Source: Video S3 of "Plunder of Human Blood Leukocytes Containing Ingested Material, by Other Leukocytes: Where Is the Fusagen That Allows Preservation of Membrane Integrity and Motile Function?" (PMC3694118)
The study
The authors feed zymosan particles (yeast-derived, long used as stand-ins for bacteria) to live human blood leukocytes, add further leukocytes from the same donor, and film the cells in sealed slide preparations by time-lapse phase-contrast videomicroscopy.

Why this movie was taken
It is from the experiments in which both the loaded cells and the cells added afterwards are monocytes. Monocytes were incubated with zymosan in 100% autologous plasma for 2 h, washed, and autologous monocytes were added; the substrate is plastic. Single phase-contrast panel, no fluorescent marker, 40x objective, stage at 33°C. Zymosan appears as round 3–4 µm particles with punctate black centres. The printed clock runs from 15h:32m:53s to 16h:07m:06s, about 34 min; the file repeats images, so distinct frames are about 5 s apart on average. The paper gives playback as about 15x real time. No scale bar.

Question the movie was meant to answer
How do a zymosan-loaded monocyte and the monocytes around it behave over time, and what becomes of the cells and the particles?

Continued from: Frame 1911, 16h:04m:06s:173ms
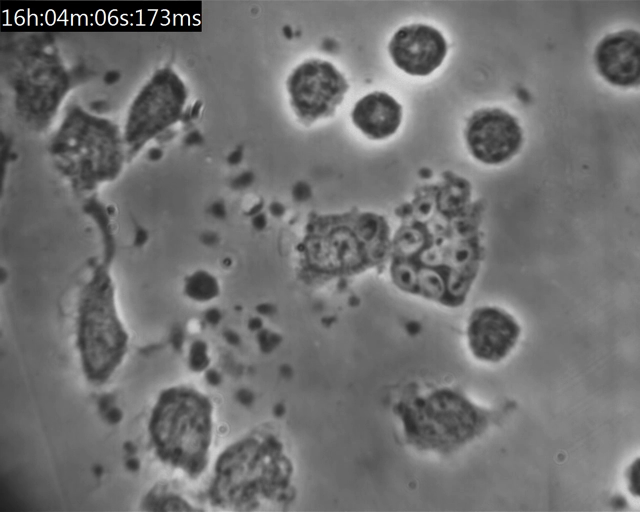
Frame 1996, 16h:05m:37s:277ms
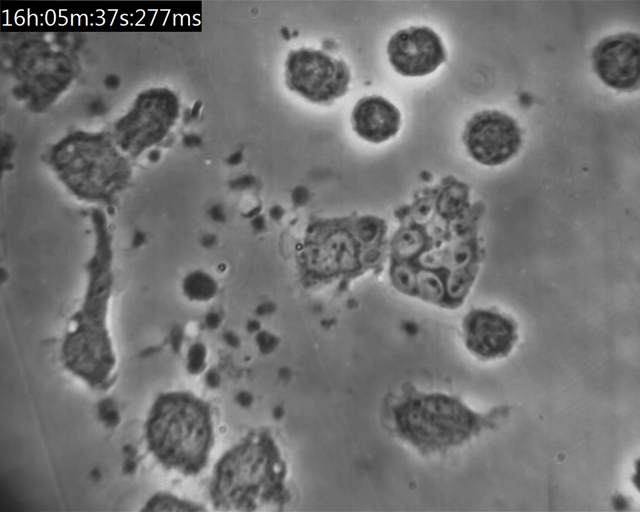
The tailed monocyte breaks away from its granular neighbour and moves its contents into its own tail. A pale gap opens at their contact within about 45 seconds. The tail then straightens and thickens from its base as the old body shrinks to a lobe at the far end. Cortical contraction probably squeezes cytoplasm along the tail, as in the knobbed cell's reversal, so this tail is not simply a passive anchor. The freed granular cell gathers into a broad, compact body. The wedge beside it steadily loses its pointed tip and becomes bean-shaped, still touching it, probably by detaching and contracting that end.

The flattened neighbour still holds its dark-centred zymosan particle, and the second rounded compartment is now sharper beside the waist, with a greyer inner body inside a clear rim. That look, and its history, make it probably the other transferred particle. The waist persists with a pale border, and the loaded monocyte retains its other phagosomes. The knobbed cell roughens and edges slightly toward the loaded cell without clear contact.

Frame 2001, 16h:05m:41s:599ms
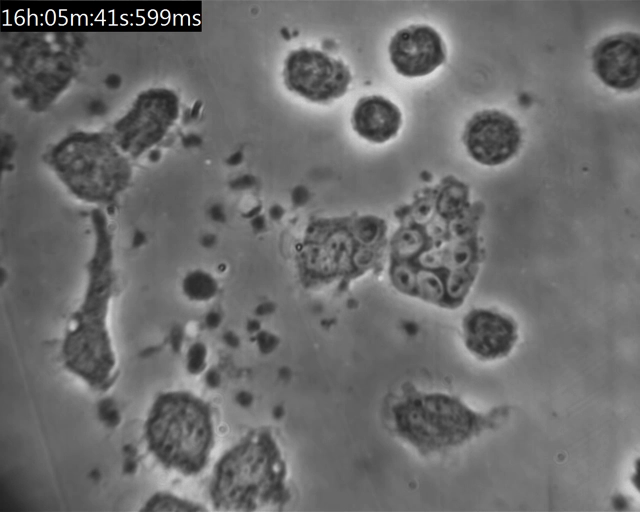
The monocyte pair keeps its overall arrangement over these 4 seconds, but the compartments inside the flattened neighbour move independently. The paler, clear-rimmed one beside the waist jumps away from the junction by about a quarter of its width, after resting there in the preceding seconds, and the nuclear contour next to it gives way a little. The dark-centred zymosan particle does not move, so a tilt or focus change of the whole cell is unlikely. A brief motor-driven run inward along microtubules would fit, as would release of local tension at the waist. The independent movement confirms two separate structures.

The narrow waist and pale border persist, so there is no sign of further transfer or fusion. The loaded monocyte keeps its phagosomes in place, the knobbed cell stays beside it without clear contact, and the tailed monocyte's reversal does not visibly advance.

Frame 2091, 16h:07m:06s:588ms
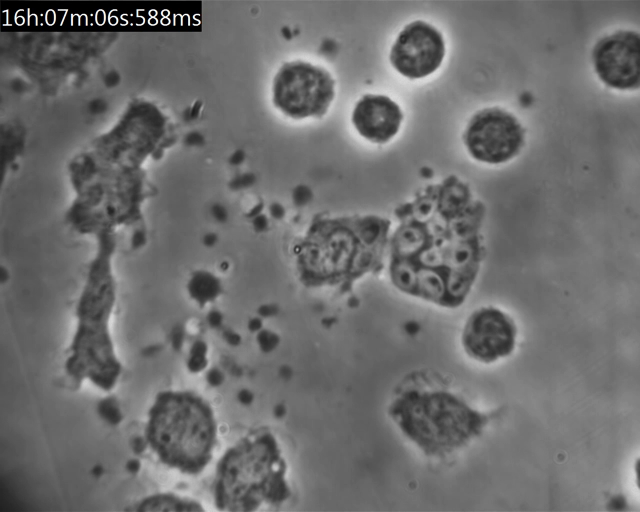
The granular monocyte spreads again and re-establishes contact with the tailed one, so their separation was temporary. Its edge advances over a small dark body, probably a platelet or debris, which stays fixed on the substrate and lies within the cell's outline by about 16h:06m:24s. Frilled lamella then extends beyond it, probably through actin protrusion. The cell may have engulfed the body or simply covered it. Its border with the bean-shaped monocyte blurs as their edges overlap, which is not evidence of fusion. The tailed cell's middle thickens and its far end forks into spurs. The ragged monocyte draws in its lobe and rounds up, and the frilled one shortens its process while fanning lamella elsewhere.

The loaded monocyte ends the movie intact, with most of its phagosomes. Its flattened neighbour remains joined to it at the narrow waist and keeps the dark-centred zymosan particle; the paler compartment dims but can still be followed beside the nucleus. This supports transfer of two particles, one more securely identified than the other, rather than engulfment of the whole loaded cell. The knobbed monocyte rounds up nearby, still without visible cargo.

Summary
Monocytes hold zymosan in phagosomes while actin protrusion and cortical contraction, inferred here, keep remodelling the cells. At 15h:32m:53s one monocyte already carries about a dozen particles, rounded and barely moving. Its neighbours probe, polarise and reverse without a shared direction. From about 15h:40m a faint strand, and by 15h:44m a thin sheet, link the flattened neighbour to it; by 15h:48m:58s that neighbour has moved its body against it. From 15h:49m:22s a new border forms on the far side of two particles that stay still at the loaded cell's near edge, and the old seam disappears. By 15h:53m:12s the neighbour has carried both inward. The darker-centred one then moves to the junction, away from it and back; the paler one blurs for about a minute but is otherwise followed in the neighbour. The junction narrows to a waist by 16h:04m:06s, and the cells remain joined at 16h:07m:06s, the loaded cell intact with most of its cargo. The knobbed monocyte repeatedly approaches without visible uptake.

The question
The movie answers this partly. The loaded monocyte survives, keeps most particles and changes from rounded to scalloped and angular. One neighbour approaches, presses against it and acquires two compartments, one clearly zymosan and the other probably so; the others do not visibly do so. Frames at 15h:32m:53s and 15h:48m:58s show both particles in the loaded cell, 15h:53m:12s shows them in the neighbour, and 16h:00m:13s and 16h:07m:06s support retention. Neither whole-cell engulfment nor lasting fusion is evident. Borders seen briefly on both sides of stationary particles favour cutting off a cargo-bearing piece over expulsion and re-uptake, but phase contrast cannot exclude overlapping lamellae or brief cytoplasmic continuity. One pair cannot give a frequency. In other systems macrophages acquire bacteria and cytosol from living cells (PMC4786427), and zymosan passes from neutrophils to macrophages (PMC6746390).

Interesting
1. The knobbed monocyte (15h:58m–16h:00m) and the tailed one (16h:04m–16h:05m) move their contents into a knob or tail, so a narrow rear may become the new cell body. I am confident of the shape change, less of contraction as its cause. Test with labelled myosin II and F-actin, and blebbistatin.

2. The particles change owner without moving: the border relocates around them, and they are carried inward only about two minutes later. I am confident of the order, less of the mechanism. If a piece of the loaded cell was cut off, donor membrane should surround the particles, as it does for bacteria transferred between macrophages (PMC6499538). Test with differently labelled donor and recipient membranes.

3. The spread neighbour acquires cargo after prolonged broad contact, while the knobbed cell touches briefly without visible uptake. Contact duration or adhesion state might gate transfer; integrins stabilise a similar transfer between macrophages (PMC12043706). Confidence is low, from two cells. Test with fluorescent zymosan and β2-integrin blockade, scoring contact time.

